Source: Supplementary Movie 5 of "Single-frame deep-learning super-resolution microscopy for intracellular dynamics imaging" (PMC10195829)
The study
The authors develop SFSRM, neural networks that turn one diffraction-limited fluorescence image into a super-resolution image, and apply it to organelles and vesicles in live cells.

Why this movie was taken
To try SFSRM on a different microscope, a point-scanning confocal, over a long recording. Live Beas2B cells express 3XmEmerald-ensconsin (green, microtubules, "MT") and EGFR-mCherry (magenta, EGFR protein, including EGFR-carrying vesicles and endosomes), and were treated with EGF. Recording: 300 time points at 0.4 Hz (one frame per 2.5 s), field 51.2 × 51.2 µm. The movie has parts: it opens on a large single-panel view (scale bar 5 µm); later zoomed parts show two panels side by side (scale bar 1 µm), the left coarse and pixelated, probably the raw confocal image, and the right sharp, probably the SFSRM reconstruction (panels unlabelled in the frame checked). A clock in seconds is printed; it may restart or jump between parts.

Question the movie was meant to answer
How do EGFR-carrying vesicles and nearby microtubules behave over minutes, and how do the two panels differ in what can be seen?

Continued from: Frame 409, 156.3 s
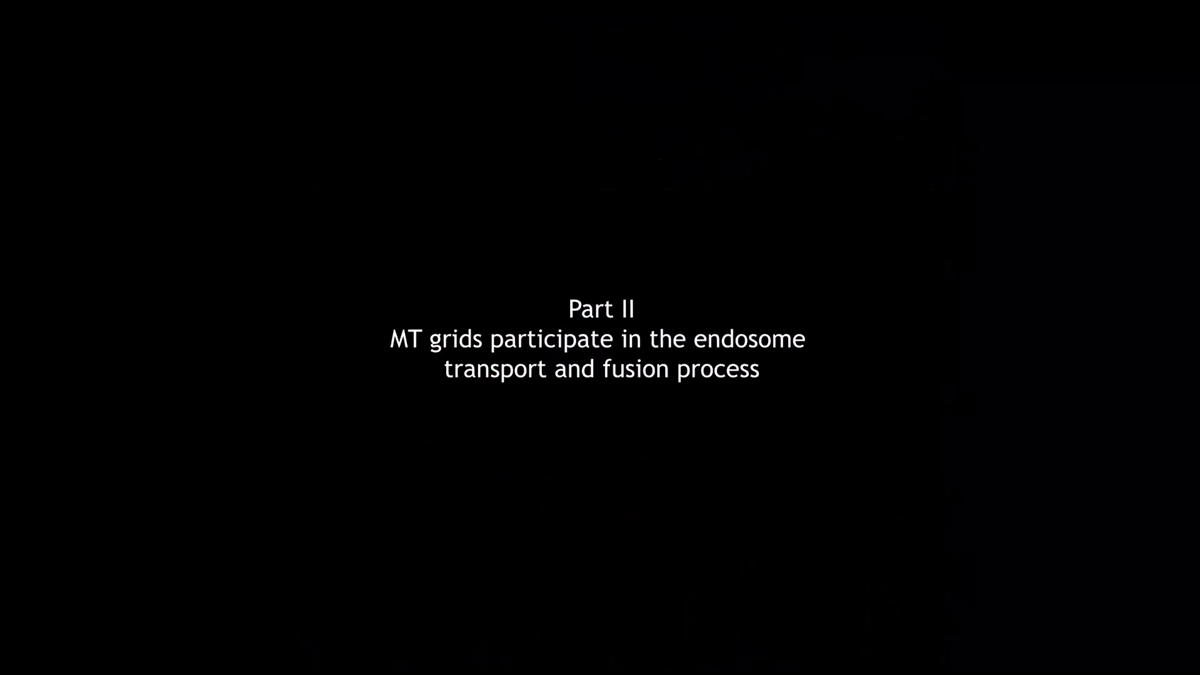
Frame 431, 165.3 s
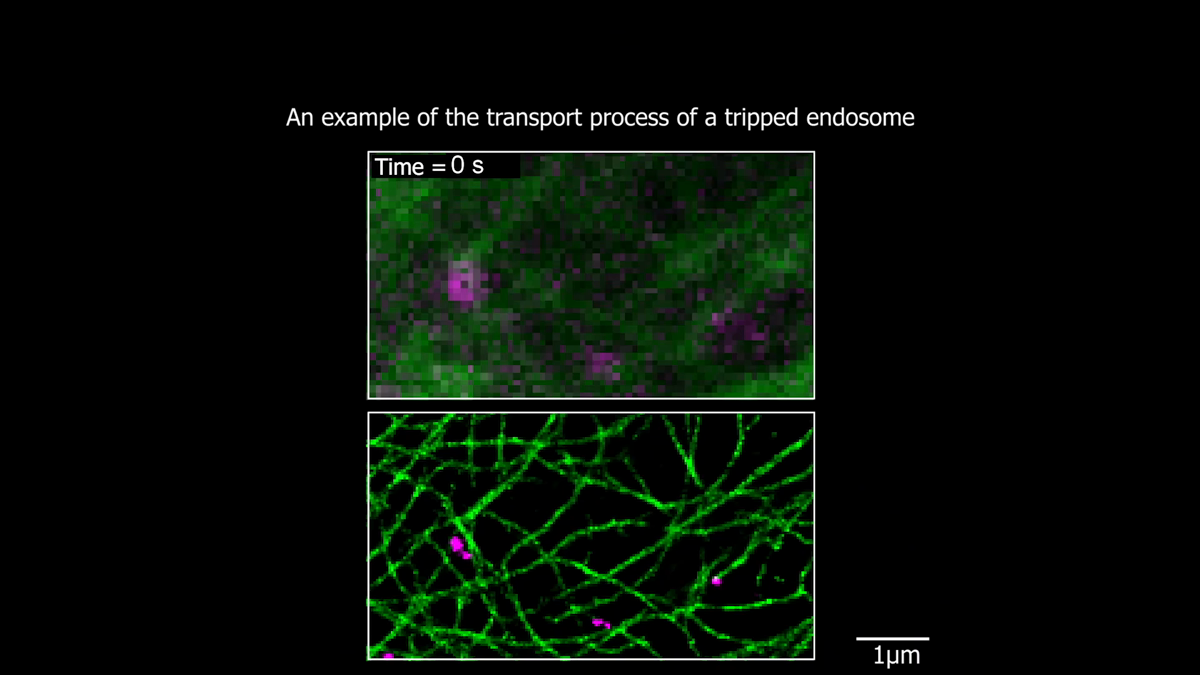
A new excerpt follows one EGFR endosome, captioned "tripped" (probably meaning trapped), in a part of the cell where microtubules form a polygonal mesh. It starts at a likely obstacle: just below the point where a thicker microtubule strand meets a crossing filament, with several more crossings within about 1 µm. There, motors on one endosome could grip several tracks at once and pull against each other, or filaments could simply block it. The mesh is tighter around the endosome than on the far side, where gaps exceed 1 µm, so a run that way would probably meet fewer junctions.

The raw receptor signal is one body about 0.5 µm wide with a slightly dim centre, which hints at receptor on the limiting membrane, though noise could do the same. Its two reconstructed lobes therefore do not establish a doublet. Two weaker carriers lie 2–4 µm away as possible partners. The raw microtubule signal is mostly haze, so individual crossings rest on the reconstruction. With only the 0 s state shown, neither transport nor trapping is yet visible.

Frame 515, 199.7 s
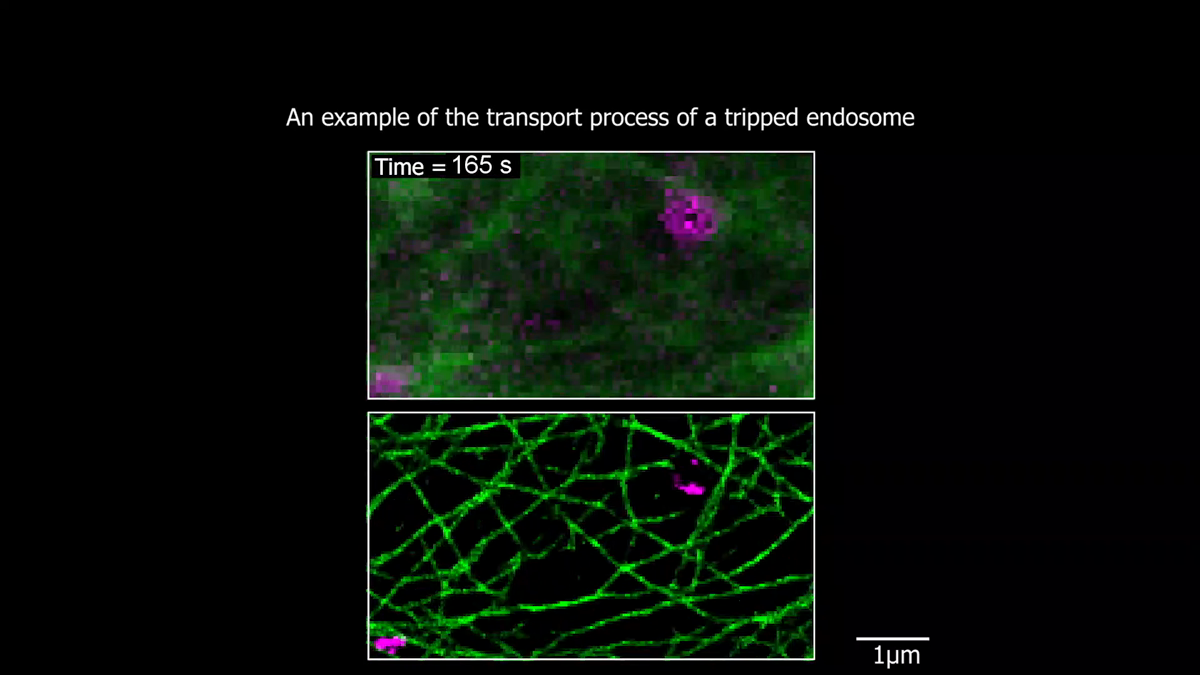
The endosome escapes its local trap and crosses the mesh in a stop-and-go fashion. It first backs up about 1.1 µm by 15 s, then lingers within about a micrometre of its start, dimming only briefly at 55 s, so it can be followed throughout. Near 85 s it makes a short move out and back, and by 95 s it lies about 0.7 µm from where it began. It then dashes about 2.2 µm by 105 s, pauses until 120 s, and advances another 1.4 µm by 130 s. After that it hovers within about 0.7 µm beside a thick microtubule strand. The same images in the whole-cell view show that this excerpt's clock runs about 1.3 times slow. On that timescale the fastest step is about 0.3 µm/s and the second advance about 0.13 µm/s. Short motor pulls broken by pauses, perhaps as motors change filaments at crossings, fit this better than slow steady travel.

The grid rearranges between snapshots, so shifting filaments may help release the endosome, but no single track can be identified. A smaller neighbour touches it at 90 and 100 s, yet a faint body is left behind after the dash, so brief contact followed by separation is likelier than fusion. The ring at 85 s and the raw dark centre at 165 s favour one large endosome with receptor on its limiting membrane.

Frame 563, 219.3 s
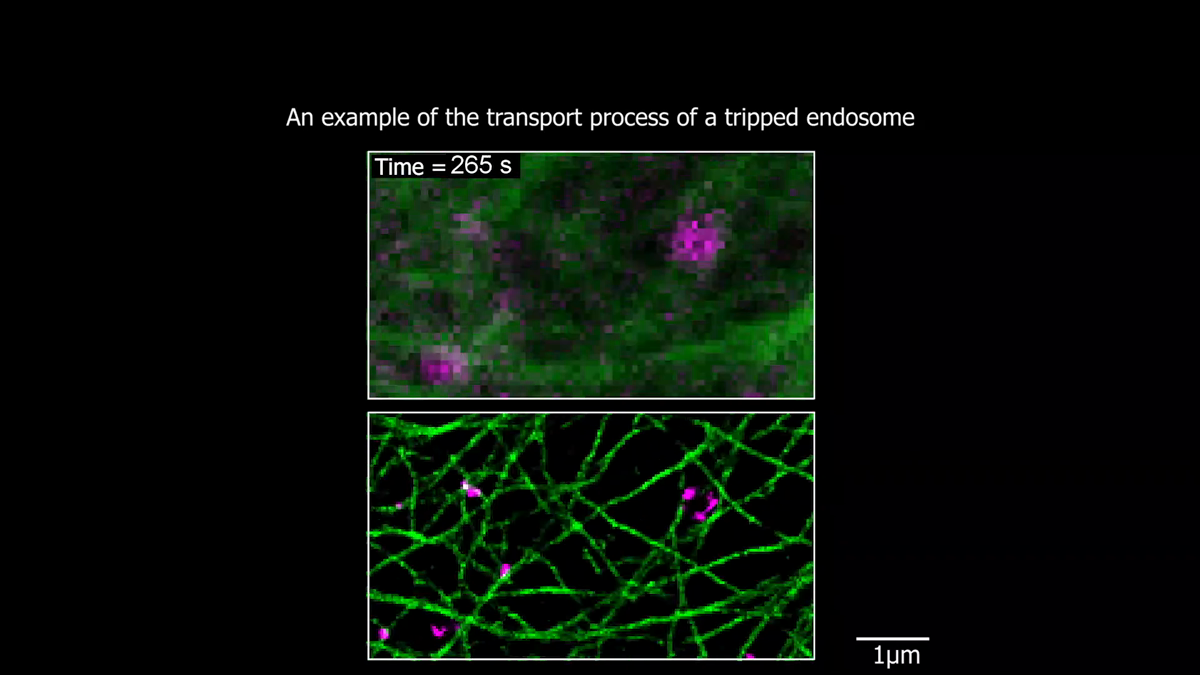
The endosome has been caught again: after its run across the mesh it wanders for 100 s on this clock, about 130 s of real time, within a patch roughly 1.5 µm across and ends only some 0.3 µm from where it began. It reverses several times; the quickest is a dart of about 0.7 µm near 225 s that is largely undone about 5 s later. A neighbouring endosome meanwhile creeps about 1 µm, mostly in one direction, so drift of the whole field cannot explain the reversals. Short, opposing motor pulls within a crowded patch probably can.

The thick strand beside it at 165 s does not persist as one recognisable track, so confinement probably depends on several changing filaments, although the raw microtubule haze cannot verify each rearrangement. At 250 s receptor forms a nearly closed ring about 0.5 µm across, and the raw body has a dark centre, strengthening the case for one large endosome.

The neighbour remains almost 4 µm away, and no fusion is visible. Smaller carriers come and go on the far side of the mesh, suggesting that the grid restrains large endosomes more than small ones.

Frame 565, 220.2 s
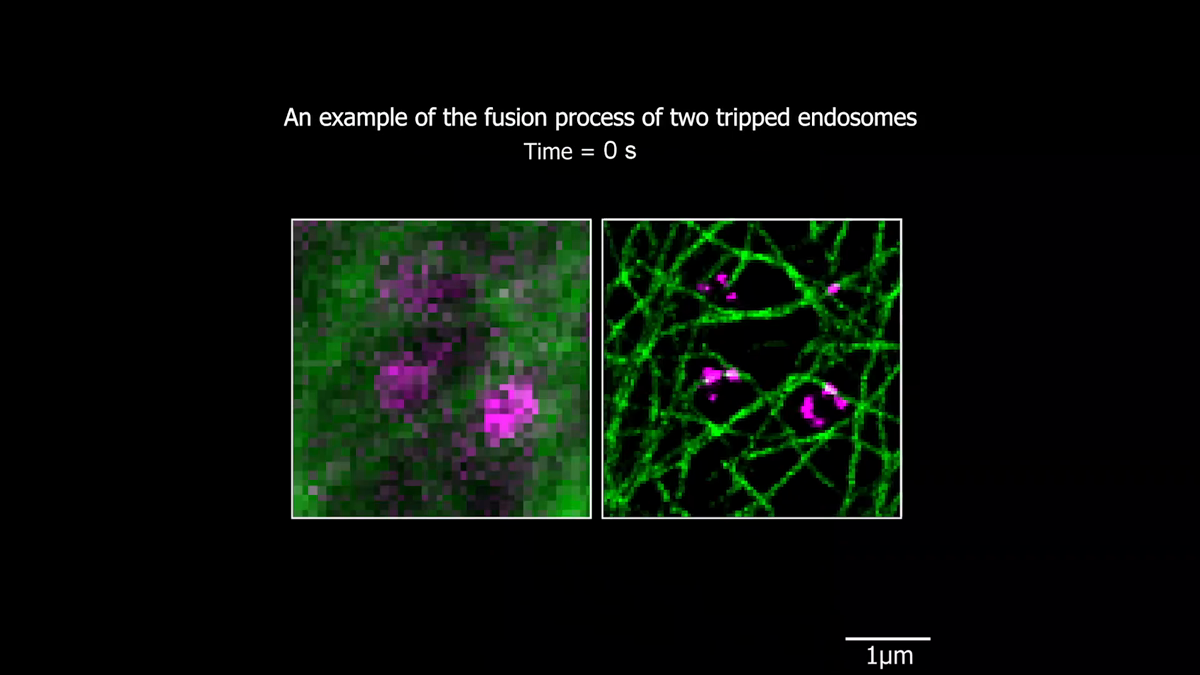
A new excerpt shows EGFR endosomes held close together but still separate, before the fusion the caption announces. The previous endosome was still isolated at 265 s, almost 4 µm from its neighbour, so that excerpt ended without fusion.

Here three raw receptor bodies, each about 0.5–0.7 µm across, lie within a 3.5 µm field. The brightest and its dimmer neighbour are about 1.3 µm apart, in adjoining meshes with a diagonal microtubule strand between them. A third, fainter one lies about 1.2 µm from the dimmer body, beyond a thick curved strand. Any pair could therefore be the partners. To touch, they must pass over or under these filaments, or the filaments must shift, unless they already lie at different depths.

The brightest endosome probably carries more receptor or sits nearer focus. If it fuses with a dim partner, the gain in signal may be small, so lasting joint movement would be the better test. Their reconstructed fragments fit receptor on limiting membranes.

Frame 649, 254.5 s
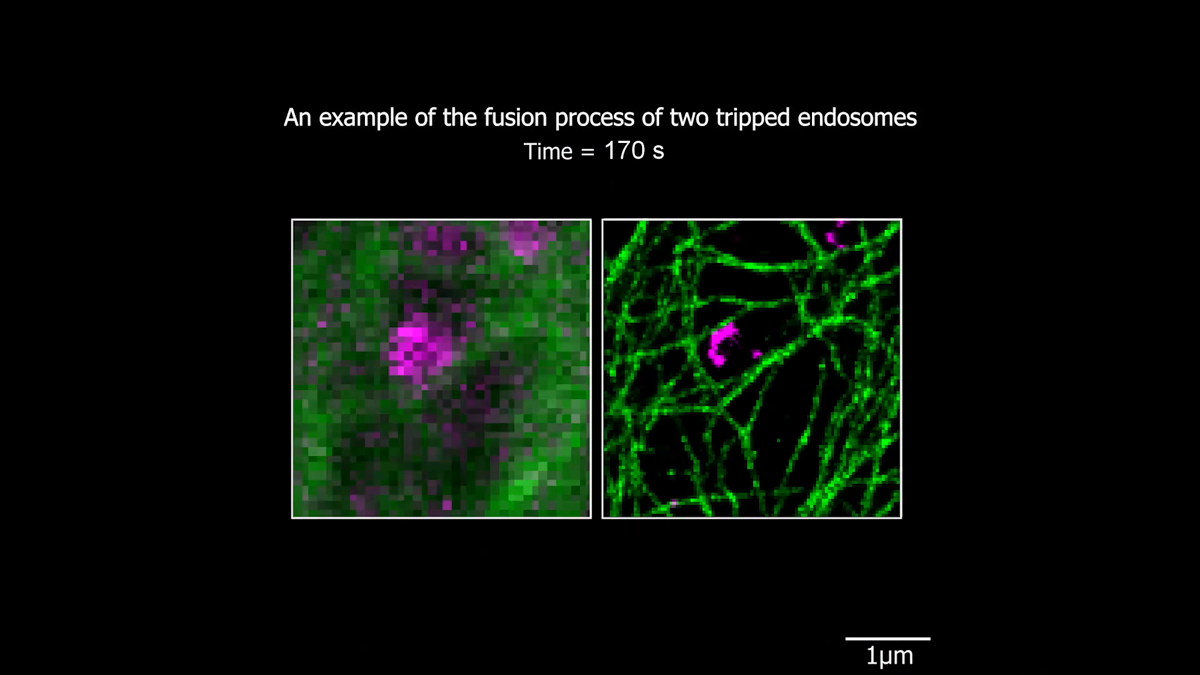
The two EGFR endosomes that began in adjoining meshes close in on each other, touch and probably fuse. These images coincide with the opening of the whole-cell view, whose clock shows that this one runs about 1.25 times slow. The partners narrow from about 1.3 µm to 1.0 µm by 25 s, when they are about equally bright, and from about 40 s they abut with centres about 0.5 µm apart, straddling the diagonal microtubule strand. They remain a touching doublet until about 75 s, as expected if docking precedes membrane merger. Motors pulling along shared or crossing tracks could bring them together, although the filaments also shift.

By 80 s one raw body remains, on one side of the strand, and it stays single through 170 s while wandering a few tenths of a micrometre as a unit. Over the first 45 s as a single body it carries about the sum of the two partners' receptor signal. That favours fusion over departure or loss of one partner, though overlap in depth is not excluded. At 145 s it has a dark raw centre, and the reconstructed ring is about 0.7 µm across, against roughly 0.5 µm for each partner. This roughly fits pooling of their limiting membranes. The 170 s arc is probably incomplete reconstruction.

The third body stays separate beyond intervening filaments. The grid keeps remodelling around the merged endosome, so it may help retain partners, but one example cannot show that it causes fusion.

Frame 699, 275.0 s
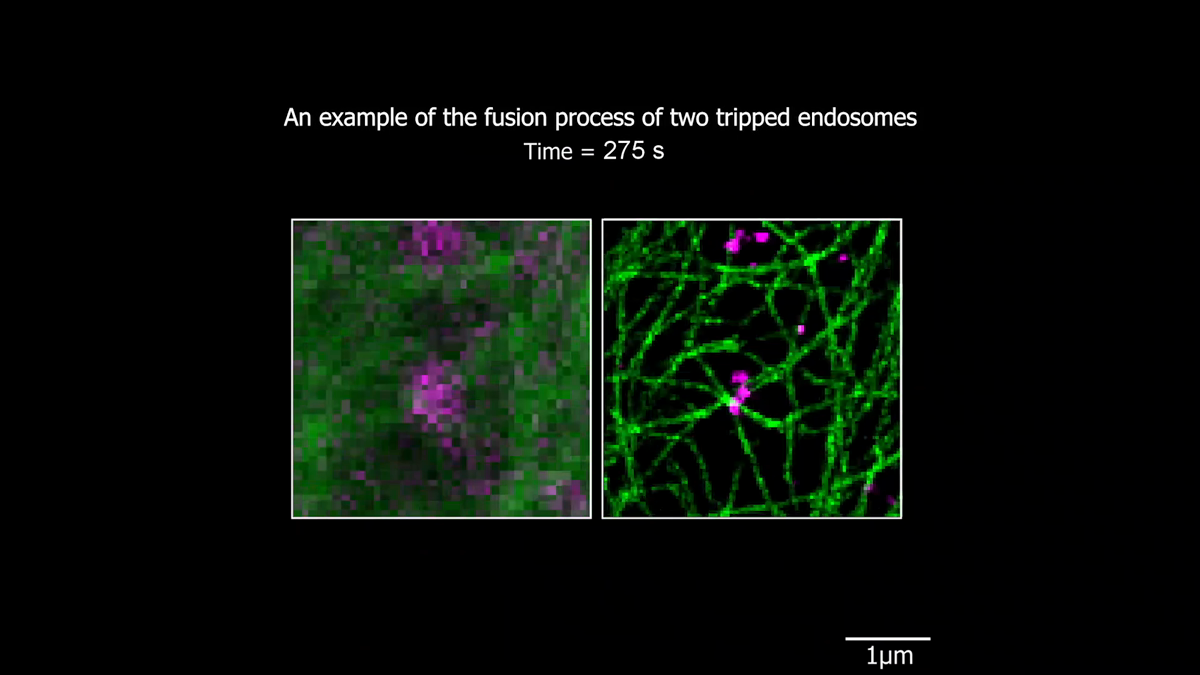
The probable fusion product keeps behaving as one endosome, and it now shifts across the diagonal strand that had bordered it. From 170 to 220 s it wanders within about 0.3–0.4 µm, and its receptor forms a nearly closed ring about 0.6 µm wide at 190 s, as expected for one limiting membrane. It then moves about 0.7 µm in 15 s to lie on the strand, steps 0.4 µm sideways to its far side by 255 s, and returns about as far by 275 s, to a point where several filaments meet. Motors changing tracks at crossings, or filaments giving way, could explain this; either way the strand is not a fixed barrier.

One raw body, single from 80 to 275 s and displaced as a unit, strengthens the case for fusion. The pieces reconstructed after 220 s do not show fission: the raw body stays single. It falls to about 60% of its earlier signal as it moves at 235–255 s, recovers almost fully at 260–265 s and dims again by 275 s. Such recovery points to excursions in depth rather than bleaching or receptor loss, so the endosome may also be passing over or under filaments.

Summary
After EGF treatment, this Beas2B cell carries internalised EGFR in small vesicles and larger endosomes through a microtubule network of margin bundles and crossing filaments. In the whole-cell view (clock 0–745 s), small carriers rearranged between snapshots. Some large bodies stayed within about 1–1.5 µm for minutes, while one shuttled over roughly 3.5 µm along a margin bundle. A diffuse receptor sheet at the lower lobe faded after about 90 s. The tracks also moved: lower-lobe arcs persisted, and edge filaments curled into hooks by 715–745 s.

The excerpts are enlarged replays of the same recording, and most of their clocks run 1.2–1.6 times slow against it. The three trapped examples show two endosomes, one of them twice. One jostled locally; the other made runs of about 1.5 and 2 µm in about 5 s each. Another crossed several meshes in two bursts between 95 and 130 s, the fastest step about 0.3 µm/s, then was held again until 265 s. In the last excerpt, two endosomes 1.3 µm apart touched from about 40 s. One raw body, at first with about their combined signal, remained from 80 to 275 s and moved as a unit, so they probably fused. Opposing motors, tethering or obstruction at crossings could explain the holding; motors and fusion proteins were not imaged.

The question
The movie answers partly. Large EGFR endosomes alternate between confinement and fast, short runs within a remodelling microtubule mesh (excerpts, movie time 114.6–155.5 s and 165.3–219.3 s), and two probably fuse (220.2–275.0 s). That the mesh causes trapping or aids fusion is only correlated; no microtubules were perturbed, and small carriers could not be traced.

The raw signal shows whole endosomes and their displacement, but blurs the mesh into haze. The probable SFSRM reconstruction separates filaments and crossings and often shows receptor rings, but it breaks single raw bodies into pieces, loses the faint surface fringe and briefly drops microtubules. Without ground truth, individual junctions remain unverified. The scale bar of the trapped examples is also too long for their enlargement: true distances there are about 1.8 times larger than it implies.

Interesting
1. Large endosomes seem more restrained than small carriers. From other work, vesicles larger than the microtubule spacing tend to pause (PMC5482975), so filament spacing might act as a size filter, or large endosomes might engage more opposing motors. Confidence is moderate to low, because small carriers were not tracked and large ones still made fast runs. Test: track both classes in 3D at faster rates, with low-dose nocodazole or dynein inhibition.

2. Receptor often forms rings, with a dark raw centre at some times (such as 165 s in the transport excerpt and 145 s in the fusion excerpt). EGFR may still lie mostly on the limiting membrane, where its tail could signal, before sorting into internal vesicles. Confidence is moderate for membrane location, low for sorting stage. Test: co-image Rab5, Hrs and CD63, with correlative electron microscopy.

3. Contact does not always lead to fusion: the fusing pair stayed touching for roughly 45 s before becoming one, while a smaller neighbour met the transported endosome and separated. Time held together might decide the outcome, and a crowded mesh could lengthen it. Confidence is moderate for the difference, low for the cause. Test: image Rab5 and EEA1 during contacts and compare contact times after microtubule depolymerisation.

